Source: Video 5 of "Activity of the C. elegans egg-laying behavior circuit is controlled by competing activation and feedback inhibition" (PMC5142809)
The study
The authors record calcium activity and behaviour in freely moving adult hermaphrodite worms, and manipulate cells of the egg-laying circuit with mutations, optogenetics and drugs, to learn what each cell type contributes.

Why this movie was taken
The six cholinergic VC motor neurons synapse onto vulval muscles and ventral body wall muscles. Here Channelrhodopsin-2, a light-gated channel, is expressed in the VCs from a lin-11 promoter fragment (in a lite-1 mutant background), so that blue light activates them. One worm is filmed on an agar plate through a stereomicroscope, in greyscale; no fluorescent reporter is shown. The recording covers 90 s, with continuous blue light (about 470 nm) from 30 s to 60 s, and is played three times faster than real time. A printed label gives the light state ("Blue light off" in the first and last frames). The caption does not state whether the cofactor all-trans retinal was given, but it was presumably present. No scale bar is visible in the first and last frames.

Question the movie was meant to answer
What effect, if any, does activating the VC neurons have on the worm's locomotion and egg laying?

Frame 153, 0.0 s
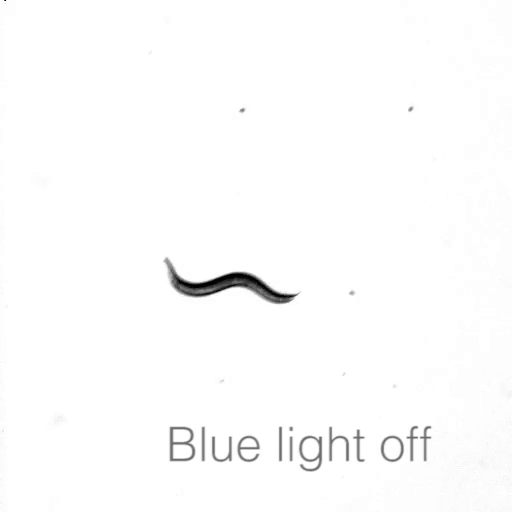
The worm is an adult hermaphrodite whose locomotion and egg laying share a motor neuron class, the VCs. It normally crawls by passing waves of dorsal and ventral body wall muscle contraction along its body: cholinergic motor neurons excite one side while GABAergic neurons relax the other. Egg laying uses a separate midbody circuit. The serotonergic HSNs promote an active state, and vulval muscles contract together to open the vulva and expel eggs from the uterus. The six VCs contact both muscle systems, so they could drive egg release, alter crawling, or do both. Light-gated Channelrhodopsin-2 will depolarize them and test this; the lite-1 background reduces the worm's own avoidance of blue light.

The worm is now in its unstimulated baseline, with the light off. Its body holds smooth alternating bends from the paler, blunter end, probably the head, to the finely tapered tail, so opposing muscles are contracting in the staggered pattern of crawling. One frame cannot show its speed or direction. No egg is visible emerging or lying beside the midbody. The scattered specks on the agar are near egg size, but could be debris; their present positions give a reference for spotting newly laid eggs.

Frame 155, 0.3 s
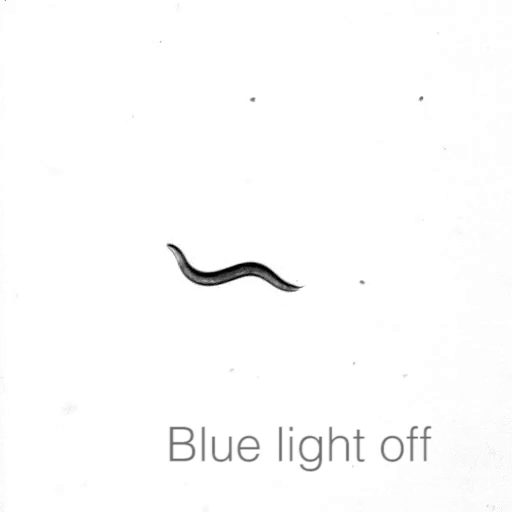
The worm is crawling forward, which fits an intact motor pattern before the VCs are stimulated. All the agar specks shift together because the field moved. Measured against them, the blunter end advances and the tapered tail follows, while the midbody bends stay almost fixed on the agar. The body is therefore sliding through its own curves: each segment takes on the bend of the one ahead as contraction passes backward, and the agar surface resists sideways slip. This supports the earlier identification of the head.

The head tip has begun to turn opposite to the neck bend behind it, so head and neck muscles are starting the next half-wave, or making an exploratory head swing. Behind it, dorsal and ventral muscles still alternate smoothly, probably through coordinated cholinergic excitation and GABAergic inhibition.

No egg appears at the midbody. The specks keep their spacing, so they remain usable landmarks for any later egg laying.

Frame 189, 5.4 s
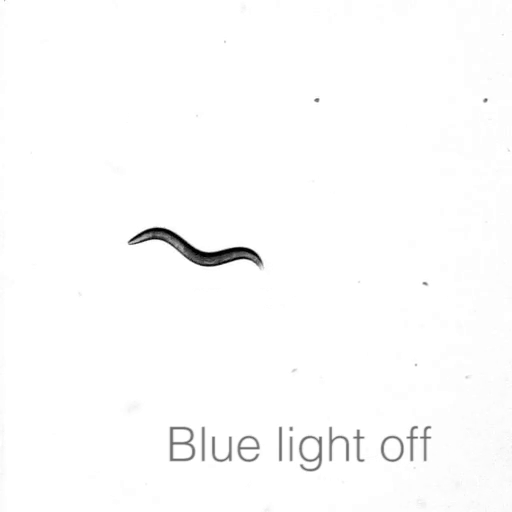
The worm keeps crawling forward, so its motor circuit is generating bends at the head and passing them tailward without VC stimulation. The head turn noted earlier became a full bend by about 1.2 s, favouring the start of a half-wave over a brief exploratory swing. That bend then moved through the midbody and neared the tail by 5.4 s, as the head formed another bend of the same sense. Each cycle thus takes roughly 4 s, and the worm gains about two-thirds of a body length relative to the agar specks. Progress dips briefly between 1.2 and 2.0 s, then resumes without reversal, so baseline speed itself fluctuates.

Probably, head circuits set the rhythm while bending of each segment helps recruit motor neurons in the next, as proprioceptive coupling does in other work. No egg appears beside the vulval region or in the worm's wake, so this stretch of crawling proceeds without visible egg laying.

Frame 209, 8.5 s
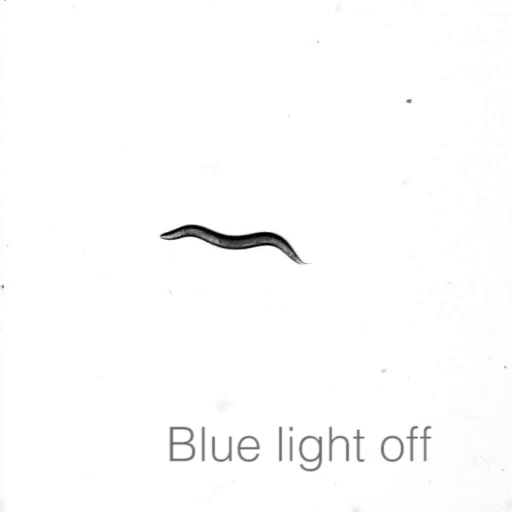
The worm completes another cycle of forward crawling with the VCs still unstimulated. The bend behind its head at 5.4 s travels through the midbody and reaches the posterior by 8.5 s, while the opposite bend ahead of the tail runs off the body. Against the agar specks, head and tail both advance by about a third of a body length, without reversal or sustained pause.

The head muscles switch sides twice: the tip curls away from the old neck bend by 6.5 s, then hooks back by 8.0 s. A new neck bend of the original sense is in place at 8.5 s, making this cycle about 3 s rather than the earlier 4 s. The bends are now shallower and the body is more extended, probably reflecting ordinary variation in muscle drive. Baseline timing and depth therefore vary, so a small change under light alone would be weak evidence of a VC effect.

No egg appears beside the midbody or in the wake.

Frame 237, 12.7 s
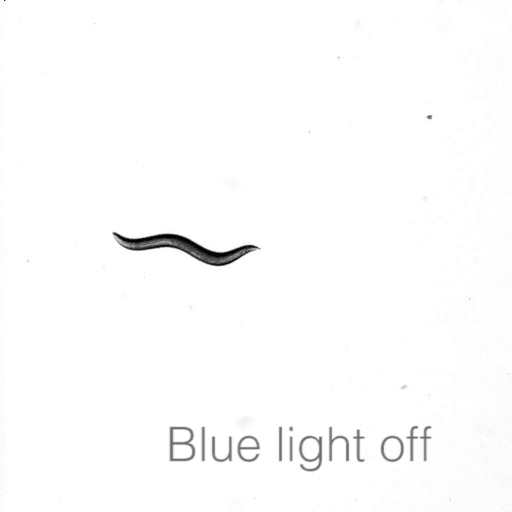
The worm keeps crawling forward in the VC-unstimulated state, and its rhythm stays near 3 s per cycle, matching the last cycle rather than the earlier 4 s one. The neck bend of 8.5 s crosses the midbody by 10.6 s and runs off the tail by 12.7 s. Behind it, a new bend of the same sense starts at the neck by 11.3 s, once the head muscles have switched sides. Relative to the agar specks, the body gains nearly half its length. Progress dips to about half the usual rate at 9.1–9.7 s, then returns to it, while the waves travel only about 10% faster afterward. Thrust therefore changes more than wave speed does.

The bends also slip backward over the agar by roughly a quarter of a body length. This qualifies the early note that they stay nearly fixed; shallow bends probably grip less firmly.

No reversal or prolonged halt occurs, and no egg appears, so neither behaviour has spontaneously shifted before the light.

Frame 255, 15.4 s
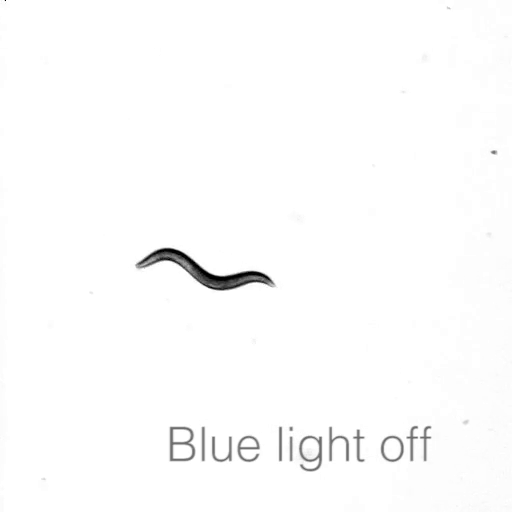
The worm's motor circuit keeps driving forward crawling at its own rhythm, with the VCs still unstimulated. The head first swings further to one side, deepening the neck bend by 13.6 s; its tip then curls the other way at 14.0 s, and an opposite neck bend is established by 14.5 s. That comes about 3 s after the last bend of the same sense, which now reaches the tail, so timing is steady although the new anterior bend is deeper. Head muscles probably received stronger one-sided drive before switching, as in ordinary steering.

Relative to the agar specks, the body gains just under a third of its length, and it is still moving at full speed at 15.4 s. The bends slip backward by somewhat under half that gain, a smaller share than in the shallow-bend stretch before, so deeper bends may grip a little better, as I guessed earlier. No reversal occurs and no egg appears.

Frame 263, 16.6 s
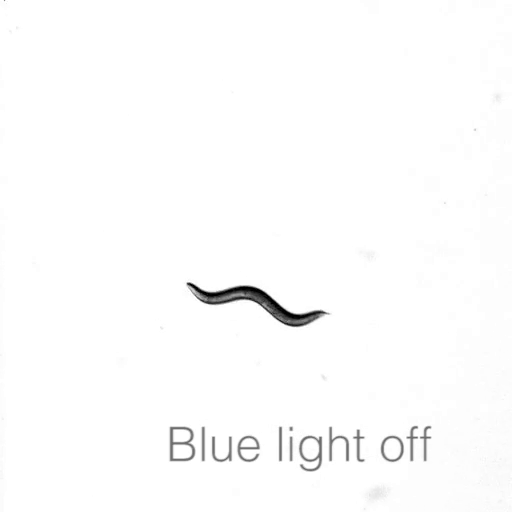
The motor circuit carries the worm through the next half-wave of forward crawling, still without VC stimulation. The head muscles relax out of the old bend by 16.0 s, the tip curls to the other side at 16.2 s, and a full opposite neck bend stands by 16.6 s, between 3.5 and 4 s after the last one of that sense, so this cycle is slightly longer than the previous ones. The deep bend of 14.5 s has meanwhile moved into the midbody, and the bend that had reached the tail has run off it.

Relative to the agar specks, the body gains about a tenth of its length. It slows briefly near 15.7–16.0 s and is back at its usual speed by 16.6 s, while the bends slip back by less than half the gain. The slow moment comes as the head muscles change sides, so thrust probably dips while force is handed from one side to the other. Which side is ventral, where the VCs contact muscle, cannot be told at this resolution. No egg appears.

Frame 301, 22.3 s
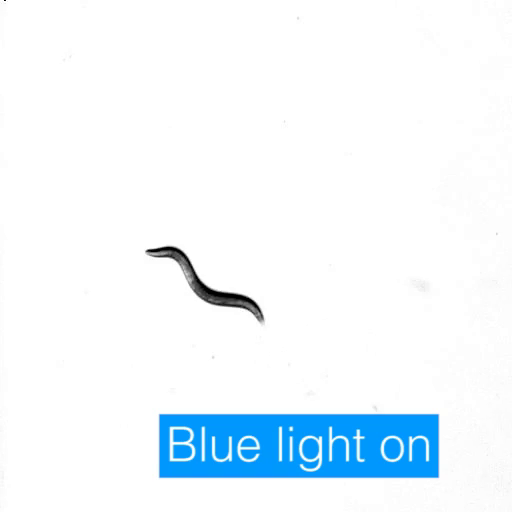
The VC neurons now enter the stimulation period, with light opening Channelrhodopsin-2 and probably depolarizing them, yet the worm is still crawling at the first illuminated view. Light came on between 21.4 and 22.3 s by the labels, not at the stated 30 s. If the clip plays at the usual 30 frames per second, its printed threefold speed makes the stretch before light only about 15 s of real time. The labels would then overstate durations by about half, and some of the stated baseline is probably not shown.

Before this, the motor circuit carried on at about 3.5 s per label cycle, probably 2.3 s in real time. The neck bend deepened by 17.5 s, reversed by 18.6 s and re-formed by 20.4 s, while bends passed to the tail. Relative to the agar specks, the body gained roughly two-thirds to three-quarters of its length with only slight dips in speed, so baseline crawling here is steady and a lasting halt would stand out.

Across light onset, the anterior bend broadens, the posterior bend reaches the tail, and progress roughly matches the preceding second. The body has not clearly shortened beyond its cyclic range, and no egg appears. Any VC effect on body wall or vulval muscle is thus not yet visible; illumination has lasted less than a second, too little to exclude one.

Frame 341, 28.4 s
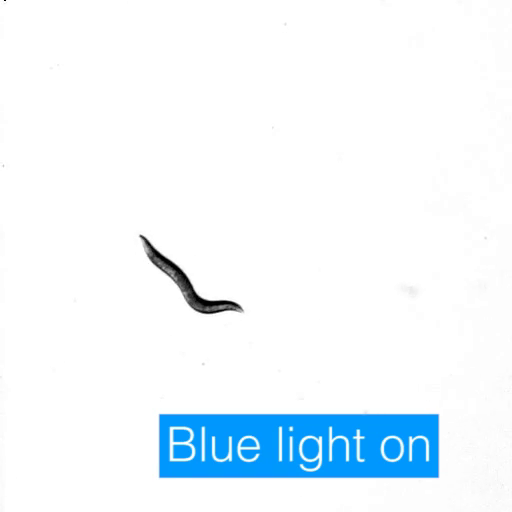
The worm's crawling nearly stops under VC stimulation, although its motor circuit is not fully paralysed. Relative to the agar specks, the midbody advances only about 6% of a body length in 6 s and the tail about 12%, against roughly 70% in a similar time before light. Forward movement ceases at 23.4–24.3 s, within about 2 s of light onset, then continues as a slow creep. This outlasts the brief baseline dips.

The wave slows too, to less than a sixth of its baseline speed along the body: the posterior bend moves only from the midbody to about two-thirds of the way back, and no full cycle is completed. The head muscles still switch sides, but the tip stays curled from 25.4 to 27.3 s.

The body also shortens by about 10% over the first 2–3 s, part of which may be a tail tip turned out of focus. This shortening explains much of the extra advance of the tail. In other work, activating all cholinergic cord motor neurons together shortens the worm [PMC6173582], so VC acetylcholine probably adds tone to ventral body wall muscle, opposing its relaxation and impeding the wave; indirect circuit effects or residual light avoidance remain possible. No egg appears, so VC stimulation has slowed locomotion without visible egg release so far.

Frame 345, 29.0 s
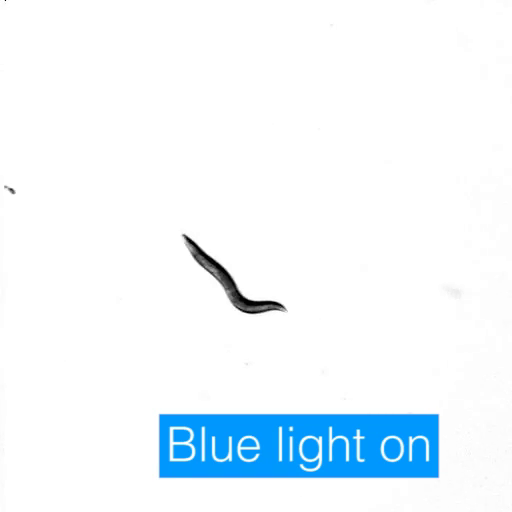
The worm remains nearly stalled under continued VC stimulation. Against the agar specks, which all shift together because the field moved, head and tail each gain only about 1–2% of a body length in 0.6 s. That is close to measurement error and no faster than the earlier slow creep.

The deep posterior bend holds its shape and barely shifts along the body, and the head-to-tail span is unchanged, so the slight shortening persists. Only the anterior changes clearly: the shallow neck bend flattens as the head straightens, so head and neck muscles still change their balance while the wave behind them scarcely advances. Such a split would fit VC output acting mainly on midbody ventral muscle, with head circuits less affected, but 0.6 s is too short to establish it.

No egg appears beside the body. The dark object that comes into view ahead of the worm was already on the agar outside the field, so it is not a newly laid egg.

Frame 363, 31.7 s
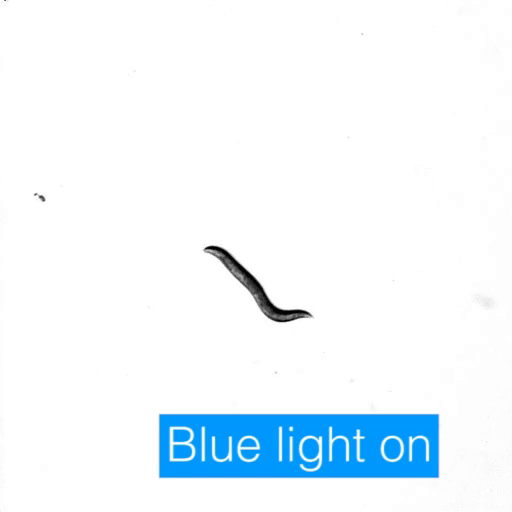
The worm stays nearly stalled under sustained VC stimulation, while its head muscles keep working. Relative to the agar specks, the tail creeps forward only about 3–4% of a body length in 2.7 s, nearly the time of a whole baseline cycle. The deep posterior bend stays at almost the same place along the body, so the contraction wave is effectively halted behind the midbody.

The head tip curls to one side by 29.4 s, straightens somewhat, curls more deeply at 30.4–30.8 s, relaxes by 31.3 s, then curls again. These swings repeat roughly every second toward the same side, and none becomes a bend that travels backward; the midbody instead straightens. This strengthens the split suggested earlier: head circuits remain active, while sustained VC drive probably holds body muscle in a fixed pattern or blocks propagation. Reduced forward command from upstream circuits could look similar.

The body shortens no further and no egg appears, so prolonged VC stimulation is still affecting locomotion without visible egg release.

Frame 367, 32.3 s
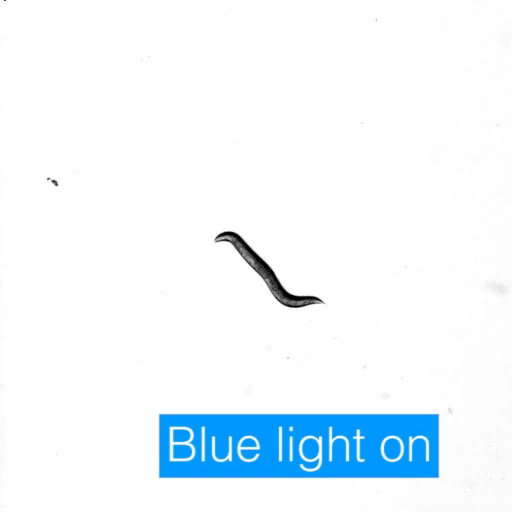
The worm stays almost halted under VC stimulation while its head muscles contract further on one side. The head tip, already curling at 31.7 s, bends more deeply by 31.9 s, and the curl is then held to 32.3 s. It turns toward the same side as the earlier head swings and takes in slightly more of the anterior, but the straight midbody behind it has not started a matching bend.

Relative to the agar specks, the tail gains only about 1–2% of a body length, near measurement error, and the posterior bend stays in place. Head motor circuits therefore remain active without driving a travelling wave, although 0.6 s is too short to show that this curl will fail to propagate. Without a clear ventral side, it remains uncertain whether the held posterior bend reflects contraction of the ventral muscles that the VCs contact, or simply a stalled pattern.

No egg appears beside the body.

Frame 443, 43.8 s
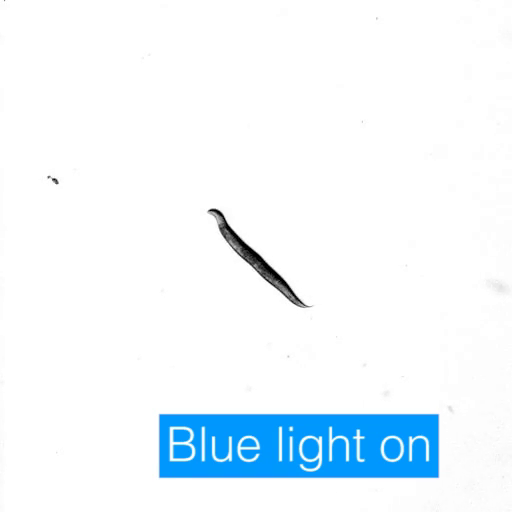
The worm's body muscles settle into a nearly straight, almost motionless posture under continued VC stimulation, while its head still bends actively. Relative to the agar debris, the body gains only about 10% of its length in 11.5 s, enough time for more than three baseline cycles. The posterior bend gradually shallows and slips toward the tail tip at about a tenth of the normal wave speed, and no new bend replaces it.

The head curl seen at 32.3 s fades by 38.1 s without producing a midbody bend. The head then flips sharply to the other side by 40.0 s, and its tip curls back by 43.8 s, leaving a small S confined to the head and neck. Head circuits therefore still alternate, but their bends do not propagate.

The loss of the posterior bend weakens my idea that VC drive holds a fixed one-sided contraction. More balanced muscle tone, or reduced drive to the wave-generating motor neurons, now fits better. The body regains a little length as it straightens but stays shorter than during baseline crawling, which leans toward raised tone. No egg appears.

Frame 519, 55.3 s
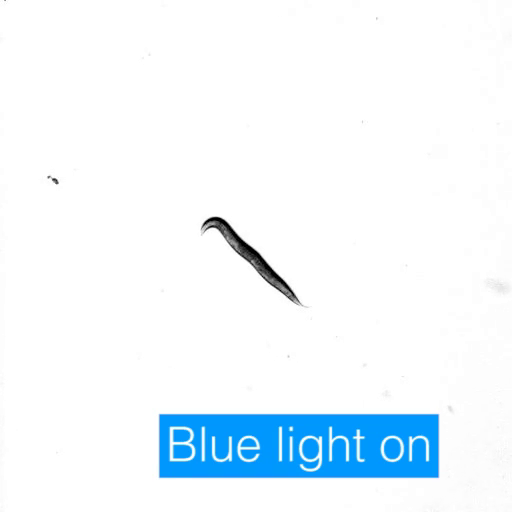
The worm's body remains almost immobile under continued VC stimulation, while its head and neck muscles now hold a one-sided bend. The small S in the head gives way by 45.8 s to a broader curl toward the side its tip already faced. The curl opens partly by 49.5 s and tightens again by 55.3 s without switching sides or travelling backward, although this spans about three baseline cycles. Relative to the agar debris, the midbody creeps forward by about 4% of a body length and the tail by about 6%, with no reversal and almost no wave travelling along the body. Head drive is thus still being adjusted, but alternation is no longer evident and the midbody keeps only slight bends. Raised body wall tone or reduced wave-generating drive both still fit, though the body remains shorter than at baseline, which tone would explain more directly.

Light has lasted at least 33 s by these labels, about 22 s on the shorter real timescale suggested at light onset, so it has not overrun the stated 30 s.

No egg appears, so even prolonged VC stimulation has produced arrest without visible egg laying.

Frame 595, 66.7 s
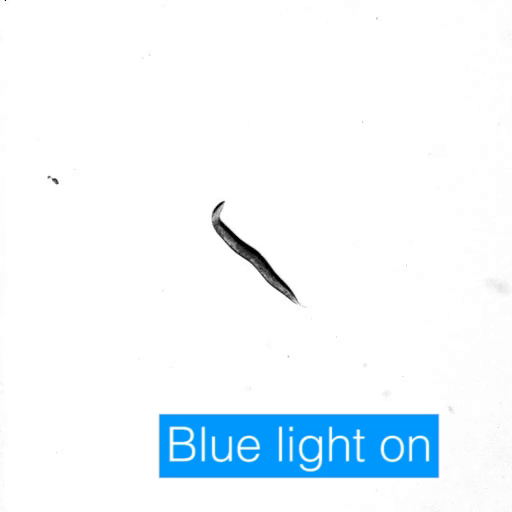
The worm's body stays arrested under continued VC stimulation, but its head motor circuit can still switch sides, so alternation was suspended rather than lost, as the last note might have implied. The head curl is held until 63.0 s, with its tip only tightening and opening slightly. The head then straightens by 64.8 s and bends sharply to the opposite side by 66.7 s.

This reversal takes under 4 s and reaches the neck, yet the midbody keeps its slight bends. The body creeps forward only about 3–4% of its length relative to the agar debris. Head muscles receive much of their input from nerve-ring motor neurons, so they may escape VC influence on midbody muscle or its motor circuit. Whether this new bend will travel backward cannot yet be judged.

No egg appears. By these labels, light has lasted at least 44 s, or about 29 s on the shorter real timescale, close to the stated 30 s.

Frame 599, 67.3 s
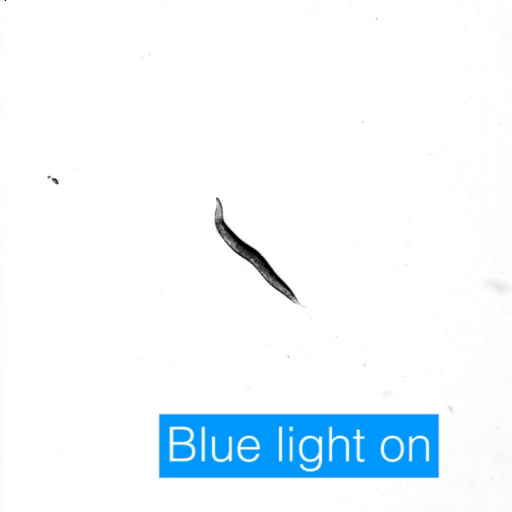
The worm's head muscles switch sides again within about half a second, while its body remains arrested under VC stimulation. The sharp head bend opens by 66.9 s, and by 67.3 s the tip leans the opposite way, leaving a small S of head and neck. The bend seen at 66.7 s survives, shallower, at the neck. This sequence, tip reversing ahead of a neck bend, also began half-waves during baseline crawling, so head circuits can still alternate quickly after holding one curl for many seconds.

The midbody keeps the same slight bends, and the tail moves at most about 1% of a body length against the agar specks, close to measurement error. The neck bend has therefore not yet clearly passed backward. Head activity may be recovering, perhaps as Channelrhodopsin-2 current or VC transmitter release declines under long light, but an exploratory head swing would look the same. No egg appears.

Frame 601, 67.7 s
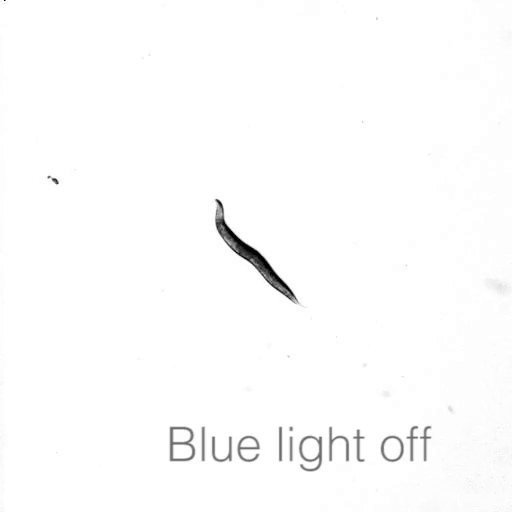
The VC neurons have just lost their light drive, between 67.3 and 67.7 s, but the worm's body has not yet resumed crawling. In other work Channelrhodopsin-2 closes with a time constant of about 12 ms in darkness [PMC3080377], so its current has probably already ended. Even so, the midbody and tail keep the same slight bends and do not move measurably against the agar debris. A few tenths of a second is only a small part of a baseline cycle, too short to tell lingering inhibition from the time needed to restart a wave.

Only the head changes: its tip hooks slightly further toward the side it had just begun to face, continuing the switch that started before light-off. That renewed head alternation therefore cannot be a response to darkness, if the printed label is accurate.

No egg appeared during the whole illuminated period. It lasts about 45 s by these labels, and half of all the frames showing the worm once the clip is complete would make it the stated 30 s at threefold speed. Recovery of the travelling wave would now show whether the arrest depends on light.

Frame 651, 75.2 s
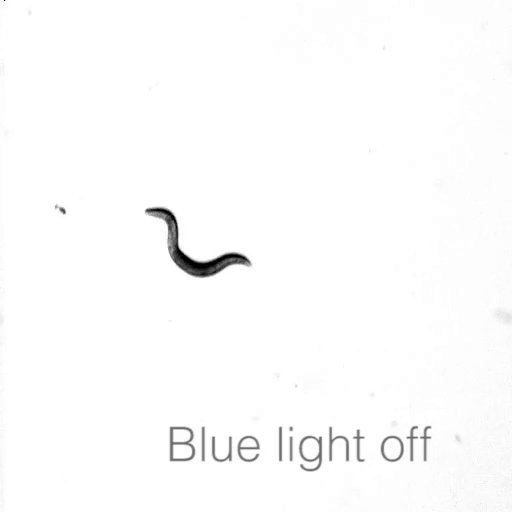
The worm recovers its travelling wave after the VCs lose their light drive, so the arrest was reversible. The tail hardly moves until 68.9 s, then advances about 12% of a body length by 70.2 s and nearly 60% overall by 75.2 s, relative to the agar debris. Over the last 2.6 s the midbody moves at about four-fifths of baseline speed.

The neck bend left at light-off travels through the midbody by 70.2 s and reaches the posterior by 71.4 s. It began under light but clearly spread only afterward, which answers the earlier question about propagation. The next head bend deepens until 71.4 s, then passes tailward as the head switches by 72.6 s and again by 75.2 s, still slower than the baseline rhythm. The body also lengthens again, but only from about 71–72 s, after the wave has restarted.

The lag of 1–2 s by the labels, about 1 s in real time, probably reflects restarting coordinated muscle activity as VC transmission wanes. In other work, muscle contracted directly through Channelrhodopsin-2 relaxes to its original length within about 1 s of light-off [PMC3080377]. Head switching before darkness leaves some spontaneous recovery possible. No egg appears.

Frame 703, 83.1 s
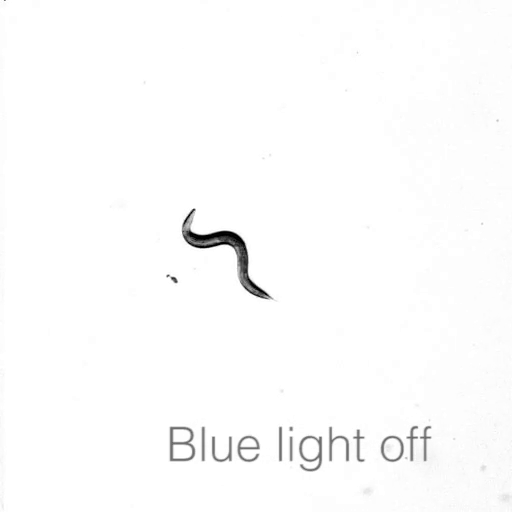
The worm keeps crawling forward with the VCs unstimulated, so recovery of its travelling wave is sustained rather than a brief escape from arrest. The neck bend of 75.2 s passes through the midbody by 77.8 s and nears the tail by 80.5 s, and the opposite bend that forms behind the head at 77.8 s follows the same path. Head bends now propagate again, unlike most of those made under light.

The gait differs from baseline, however. Bends are clearly deeper along most of the body, with roughly double the curvature at the midbody by 80–83 s. They travel tailward at about 70% of the baseline speed, and bends of the same sense recur about every 5 s against 3–4 s before light. The worm gains about 60–65% of a body length in 8 s relative to the agar debris, slowing after 81.7 s. Deeper bending with a slower wave could mean that muscles contract longer or more strongly before each switch.

Deep head bends accompany a change of heading, so steering may account for some of this; lingering effects of VC release, a response to light or ordinary variation also remain possible.

The dark object beside the worm is the debris seen earlier, and no egg appears.

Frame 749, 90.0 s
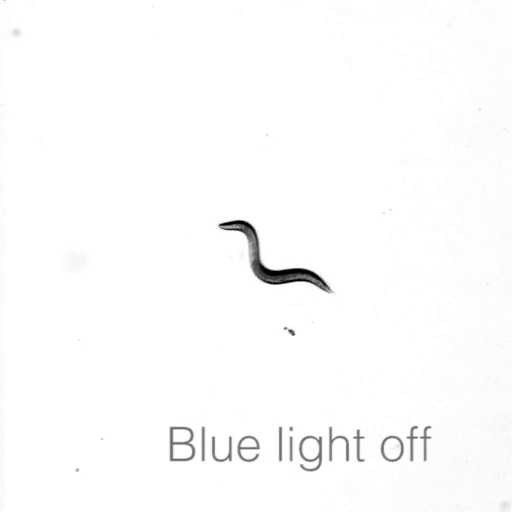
The worm's motor circuit stays in sustained forward crawling to the end, now more than 20 s by the labels after the VCs lost light drive, but its tempo has not returned to baseline. Relative to the agar debris, the body gains about half its length in 7 s, slowly until 85.3 s and then about half as fast again. The neck bend of 83.1 s reaches the posterior by 87.7 s, and the opposite bend deepens at 86.5 s and follows it. Head switches of the same sense recur about 5 s apart, so the slower, deeper rhythm persists and steering alone explains it less well.

In this worm, VC stimulation therefore coincided with a largely reversible body arrest that spared head bending. No egg appeared in any phase, so VC activation was not sufficient for visible egg laying here. In the companion recording with Channelrhodopsin-2 in the HSNs and the same light schedule, the lit worm kept sending bends along its body and laid eggs, so blue light alone does not obviously stop crawling. VC output probably restrains the body wave, perhaps steadying the worm during natural egg release, though a matched no-retinal control is still needed.

